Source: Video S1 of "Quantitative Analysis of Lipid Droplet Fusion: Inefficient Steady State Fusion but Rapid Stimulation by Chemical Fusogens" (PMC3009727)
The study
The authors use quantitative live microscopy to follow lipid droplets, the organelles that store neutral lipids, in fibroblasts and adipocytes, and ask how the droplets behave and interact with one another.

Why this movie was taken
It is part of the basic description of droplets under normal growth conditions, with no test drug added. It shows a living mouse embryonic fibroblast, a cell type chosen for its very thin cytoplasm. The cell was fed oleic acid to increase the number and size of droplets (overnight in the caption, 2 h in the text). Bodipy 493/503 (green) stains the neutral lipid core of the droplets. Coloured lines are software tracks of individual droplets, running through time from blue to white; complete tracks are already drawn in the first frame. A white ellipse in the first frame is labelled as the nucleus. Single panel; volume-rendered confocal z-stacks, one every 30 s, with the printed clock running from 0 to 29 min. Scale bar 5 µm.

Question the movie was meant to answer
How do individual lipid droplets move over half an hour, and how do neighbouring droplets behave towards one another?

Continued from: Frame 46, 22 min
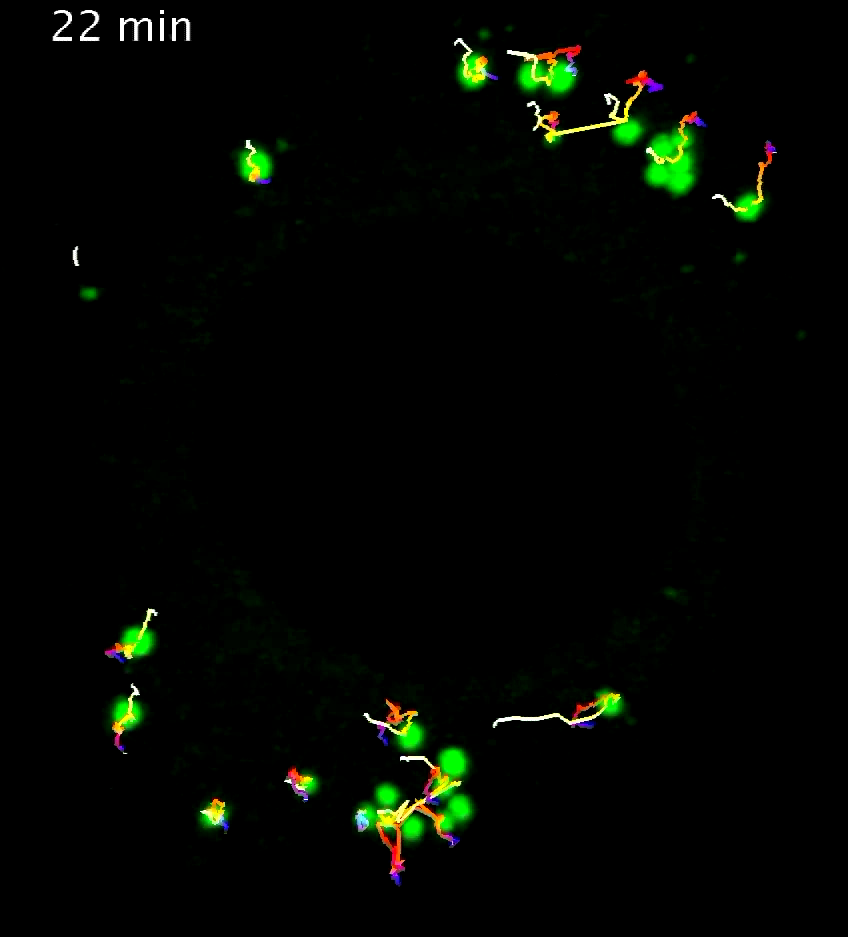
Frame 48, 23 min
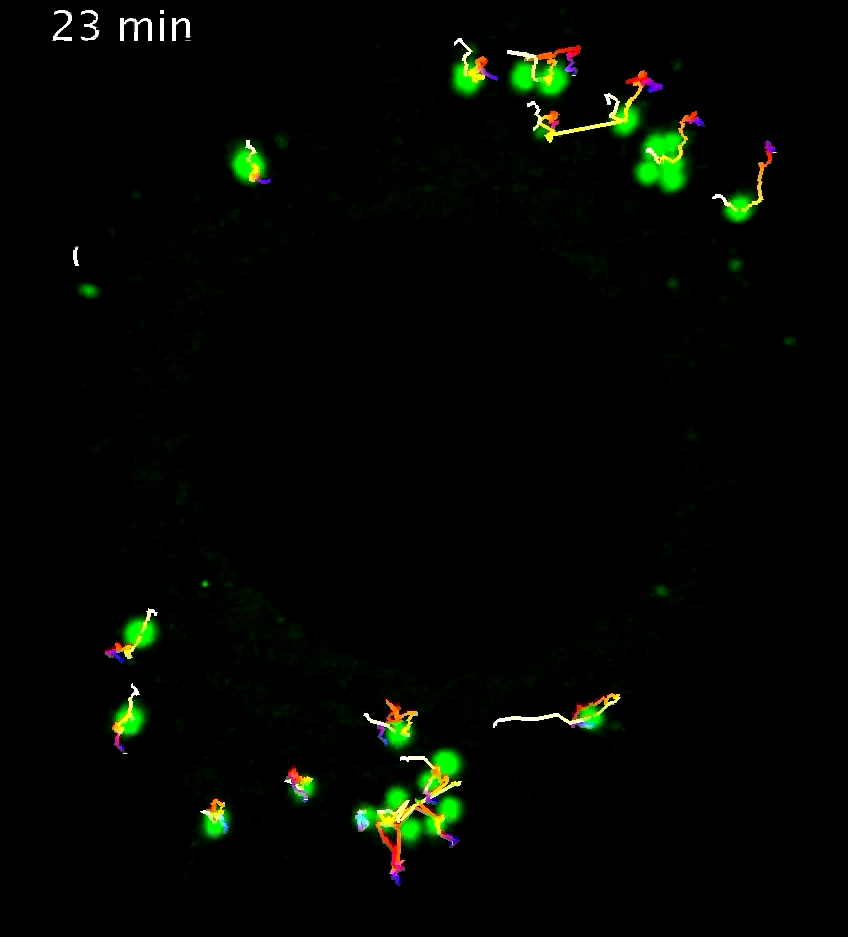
A solitary droplet on the clustered flank is now making one of the larger moves of this minute, about 1 µm along the nuclear edge toward the cluster, in two similar-sized 30 s steps. Its neighbours move much less, so a local pull, by a motor or by moving ER, is more likely than drift alone. The average pace, near 0.02 µm/s, is slow for continuous motor transport: droplets running on microtubules in starved cells elsewhere reached about 0.14 µm/s [PMC10582609]. It is also returning over ground it covered earlier. Its pre-drawn track continues onward, so this may begin a longer run.

The two droplets that had moved in parallel now separate by about 0.5 µm, first one stepping and then the other. This weakens the idea that one flowing patch of cytoplasm carries both.

The cluster keeps tightening, mainly because an edge droplet moves about 0.4 µm inward, but separate cores remain. Across the nucleus, many droplets share a small sideways shift, probably drift. The touching pair keeps two cores and the group of five opens slightly; no fusion is visible.

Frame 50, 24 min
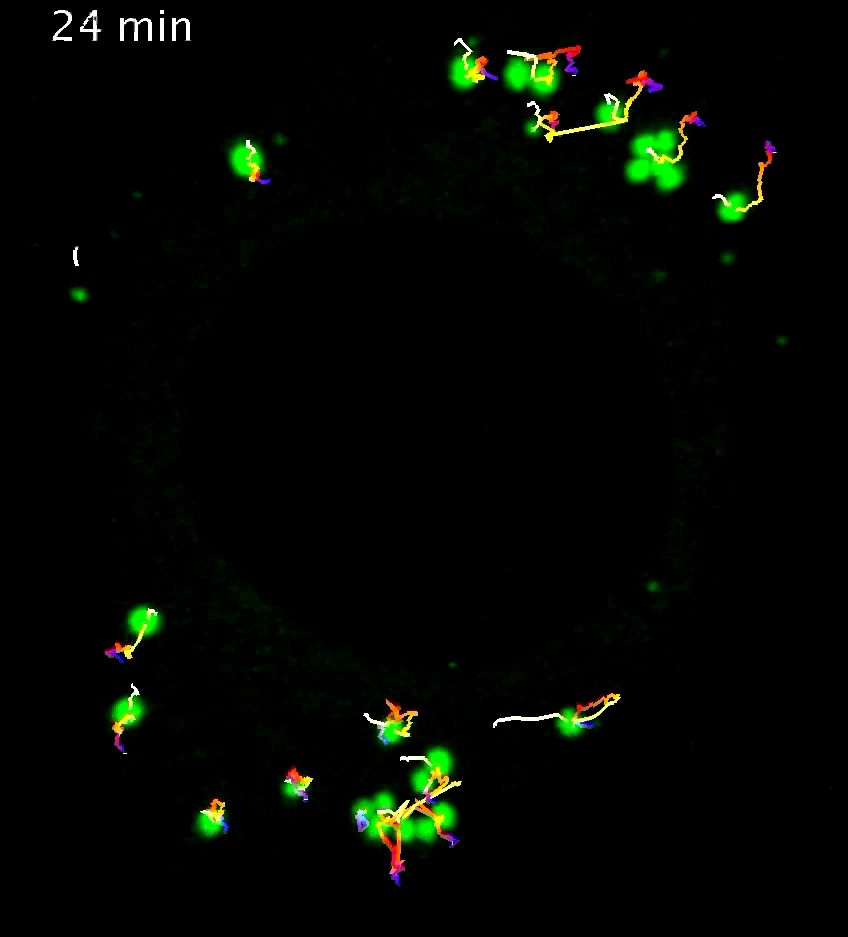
The cluster is switching contacts again, so its droplets hold neighbours without holding any one partner. In the first 30 s a droplet on its upper edge steps about 0.3–0.4 µm to meet the outermost droplet on that side. Others along the far edge close up into a nearly continuous chain. Separate cores persist, so nothing suggests fusion.

In the second 30 s most droplets on both sides of the nucleus, including faint, isolated ones, shift about 0.25 µm the same way, probably cell or stage drift. The solitary droplet heading toward the cluster advances steadily, by about 0.4 µm in each 30 s, and some of the second step is this drift. Over the whole minute it still outpaces its neighbours, which favours a slow local pull over a fast motor run.

One solitary droplet farther along this flank moves about 0.4 µm toward the nucleus, partly against the drift, so its force must be local. Across the nucleus, the group of five opens to four clear lobes, another sign that its tightening was packing or overlap. The touching pair keeps two cores.

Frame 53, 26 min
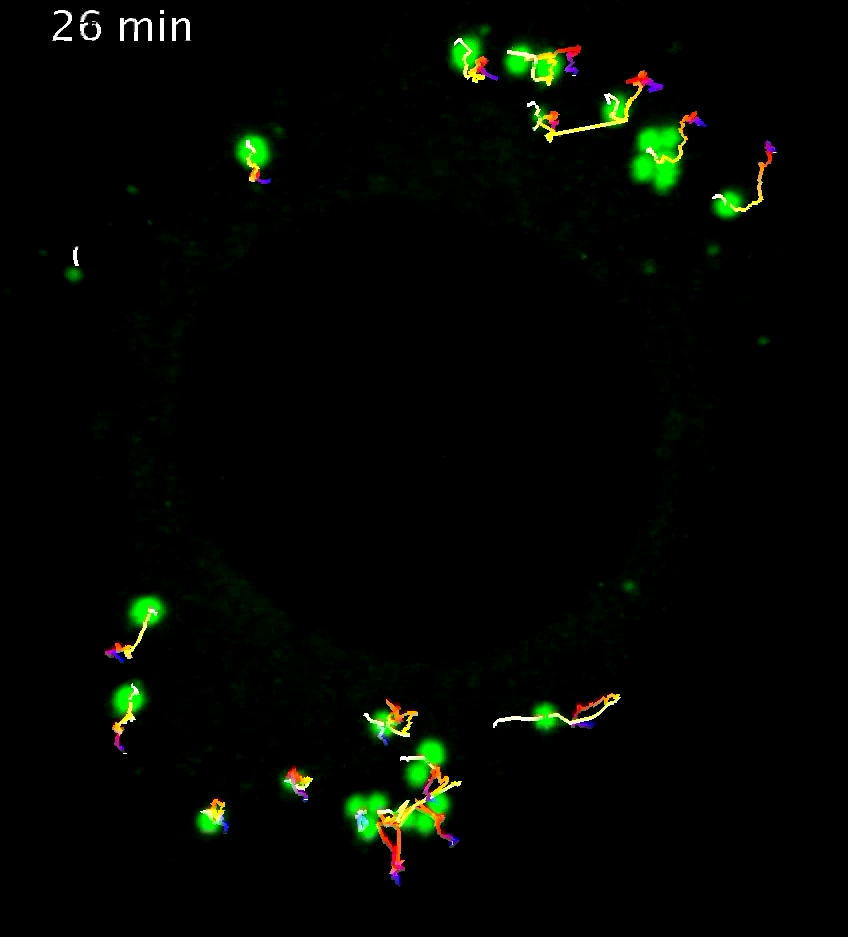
The solitary droplet on the clustered flank keeps heading toward the cluster, but its motion now looks largely like being carried by the surrounding cytoplasm. It covers about 1 µm in uneven steps. A faint, isolated droplet farther along the nuclear edge moves the same distance the same way, and other faint droplets up that side of the cell follow by roughly 0.5–0.7 µm. The nuclear margin there, outlined by the dim cytoplasmic Bodipy rim, retreats by a similar amount. Droplets on the opposite flank do not share this motion, so whole-cell drift alone cannot explain it. Local cytoplasmic flow, contraction or movement of the nucleus is likely, which weakens my earlier preference for a pull on this droplet alone, though a slow pull may still contribute.

Many other droplets, including the clustered ones, shift 0.3 µm or more along a common direction, probably drift; two solitary droplets barely move. In the cluster, three droplets at one end draw into a compact trio, reopening the near-continuous chain. Across the nucleus, the group of five tightens but stays four-lobed and the touching pair keeps two cores, so shared motion still brings no visible fusion.

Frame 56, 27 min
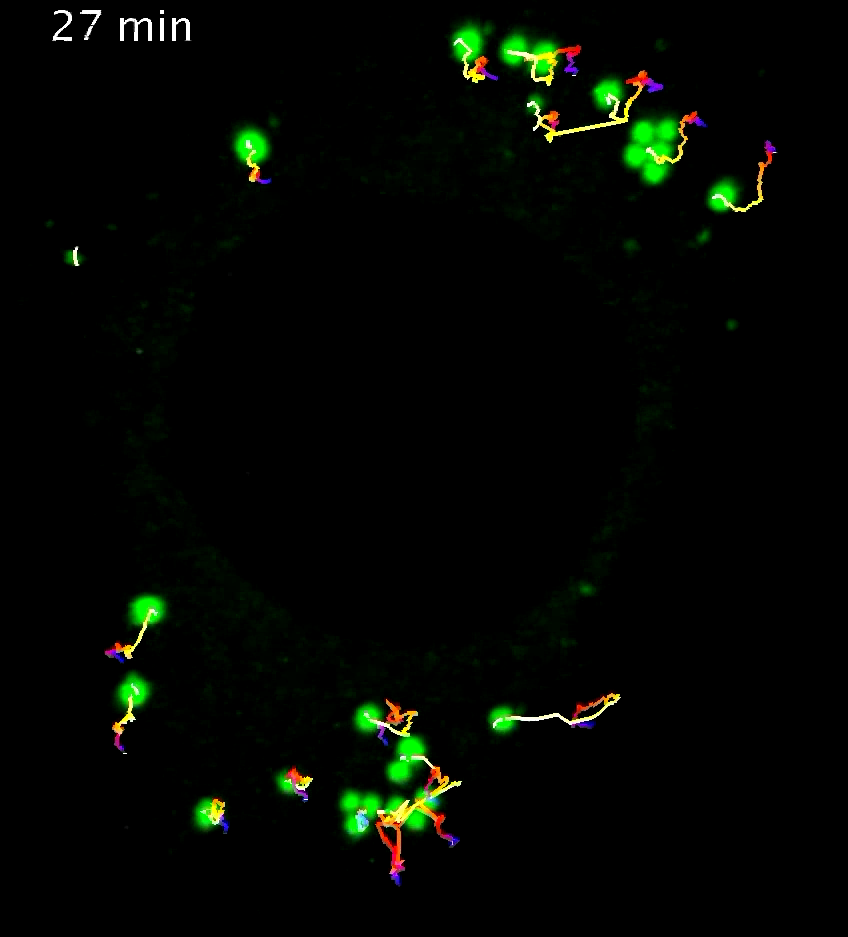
The nucleus and the cytoplasm beside it now appear to be shifting together and carrying droplets along, rather than one droplet being pulled alone. The solitary droplet heading toward the cluster covers about 1.7 µm in 90 s, fastest in the middle 30 s, and the faint droplet farther along the nuclear edge keeps the same distance and rhythm. That match strengthens shared carriage over separate motor runs. The nuclear margin beside them, seen as the edge of the dim Bodipy rim, retreats by roughly 1–1.5 µm in the same period, while the opposite margin bulges outward slightly. Nuclear movement may therefore drag its surroundings, although cytoplasmic flow or contraction pushing the nucleus would look the same.

In the cluster, the pair nearer the nucleus moves about 0.8 µm the same way and the outer members less, as shear would produce. Solitary droplets on the flank toward which the nucleus is moving barely follow or move differently, so shared drift cannot explain it all.

Across the nucleus, the group of five loosens to about five distinct lobes, the best evidence yet that its tightening was overlap, not fusion. The touching pair keeps two cores.

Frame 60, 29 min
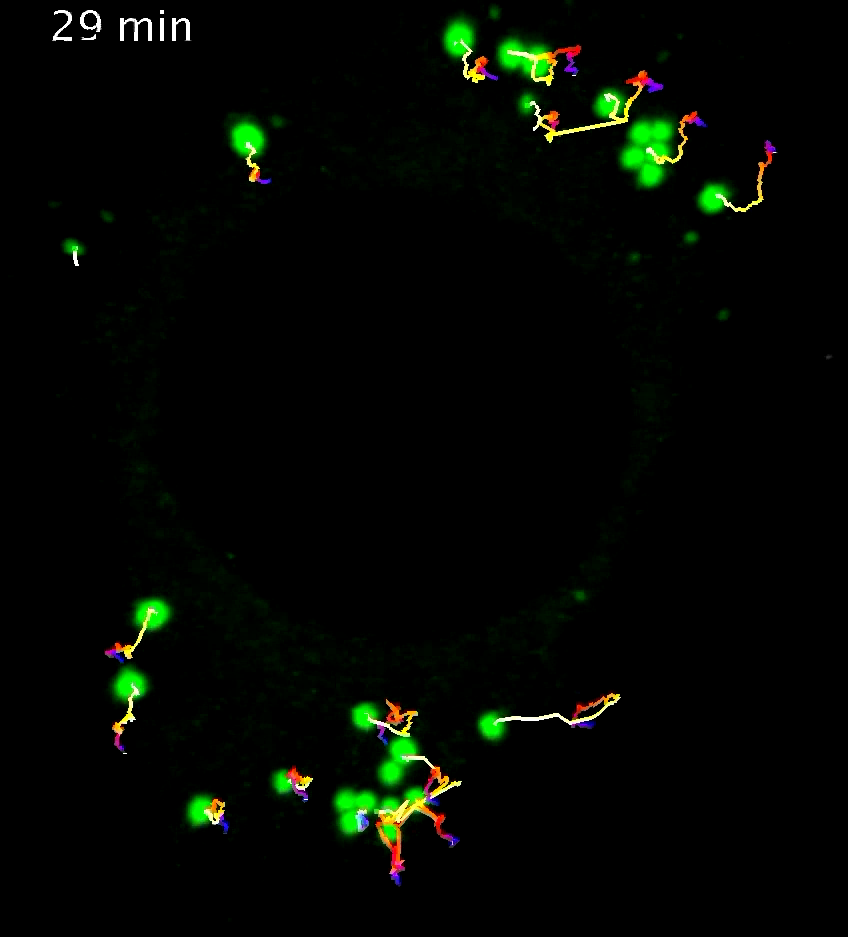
The fast movement beside the nucleus has died down, and one clustered droplet is moving independently. The solitary droplet heading for the cluster gains only about 0.4 µm in roughly 2 min and stops short of contact. Part of that matches a small shift shared by many droplets, so its earlier advance was a transient episode, not sustained transport; a pausing motor could look similar.

At the cluster's outer edge, a droplet moves about 1 µm in small steps, first away from the nucleus and then sideways, opening a gap behind it. Its neighbours move only about 0.2 µm, so a local pull, push or slack tether is likely, beyond drift or flow.

Across the nucleus, the group of five still shows about five cores and the touching pair two. Over half an hour, contacts have been made and broken repeatedly, mostly by moves under a micrometre, with no visible fusion. Contact alone therefore seems insufficient to merge lipid cores here, although slow molecular lipid exchange would not show.

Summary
This fibroblast stores supplied oleate as neutral lipid in droplets, which from other work are bounded by a phospholipid monolayer. Roughly two dozen of them, stained by Bodipy, lie in thin cytoplasm around the nucleus. They mainly jostle, but one group repeatedly rearranges: a compact four opened into a row, closed into a square (from about 4 min), became a chain (about 6 min), exchanged neighbours (10–16 min), loosened and partly split (18–20 min), drew together (22–24 min) and opened again by 29 min. About eight cores are present there at both 0 and 29 min. Across the nucleus, a touching pair parted from about 9 min and had rejoined by about 14 min, while a group of five compacted and reopened to five cores. Slow shared drift adds to these local moves. From about 23 to 27 min one solitary droplet moved farther, increasingly in step with a faint neighbour and with the adjacent nuclear margin, suggesting that nucleus and cytoplasm shifted together. Motors, ER and cytoskeleton are plausible forces, but none is labelled.

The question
Most droplets make irregular steps under 1 µm, and many end 1–3 µm from their start, partly through shared drift. The largest net move is about 4 µm, made after 22 min; before that the same droplet had wandered about 2 µm the other way. Its fastest step, 0.9 µm in 30 s, is well below the 0.14 µm/s of droplets running on microtubules in starved cells elsewhere [PMC10582609]. Neighbours touch, regroup and part, yet no fusion or obvious size change is seen; the clearest evidence is the group of five at 0, 18, 24 and 29 min. Fusion would be recognisable: in the study's movie of H-89-treated fibroblasts, a touching trio becomes one larger round core within about 3 min and stays so. The movie answers clearly that contact can persist or reverse without visible fusion. It answers only partly how droplets move: 30 s sampling can miss fast runs, crowding and drawn tracks obscure identities, and the long straight track is probably a tracking jump, since droplets remain near both its ends. One cell cannot exclude rare fusion or slow lipid transfer.

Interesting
1. The solitary droplet and a faint one nearer the nucleus move about 3 µm in parallel between 24 and 29 min. The nuclear margin beside them retreats by about 2 µm while the opposite margin moves outward by less than 1 µm, so the nucleus shifts or changes shape. Nuclear movement may drag nearby cytoplasm, or flow may push the nucleus. Good confidence in the movement, low in the cause. Test: label nucleus, mitochondria and microtubules, image every second, and inhibit myosin II or dynein.

2. The group of five stays together while travelling about 2.4 µm, whereas the other cluster exchanges neighbours. Local tethers or confinement may differ. Moderate confidence in the behaviour, low in the cause. Test: label ER, vimentin and droplet-coat proteins, then pull members apart with optical tweezers.

3. More faint, small spots can be followed late (about seven) than at the start (one or two). The dim cytoplasmic Bodipy signal also brightens from about 24 min, and one spot drifts in from the edge of the field, so existing droplets coming into the imaged volume are as likely as new ones growing from the ER. Low confidence. Test: image the full cell depth with an early-droplet marker, with and without inhibitors of triacylglycerol synthesis.

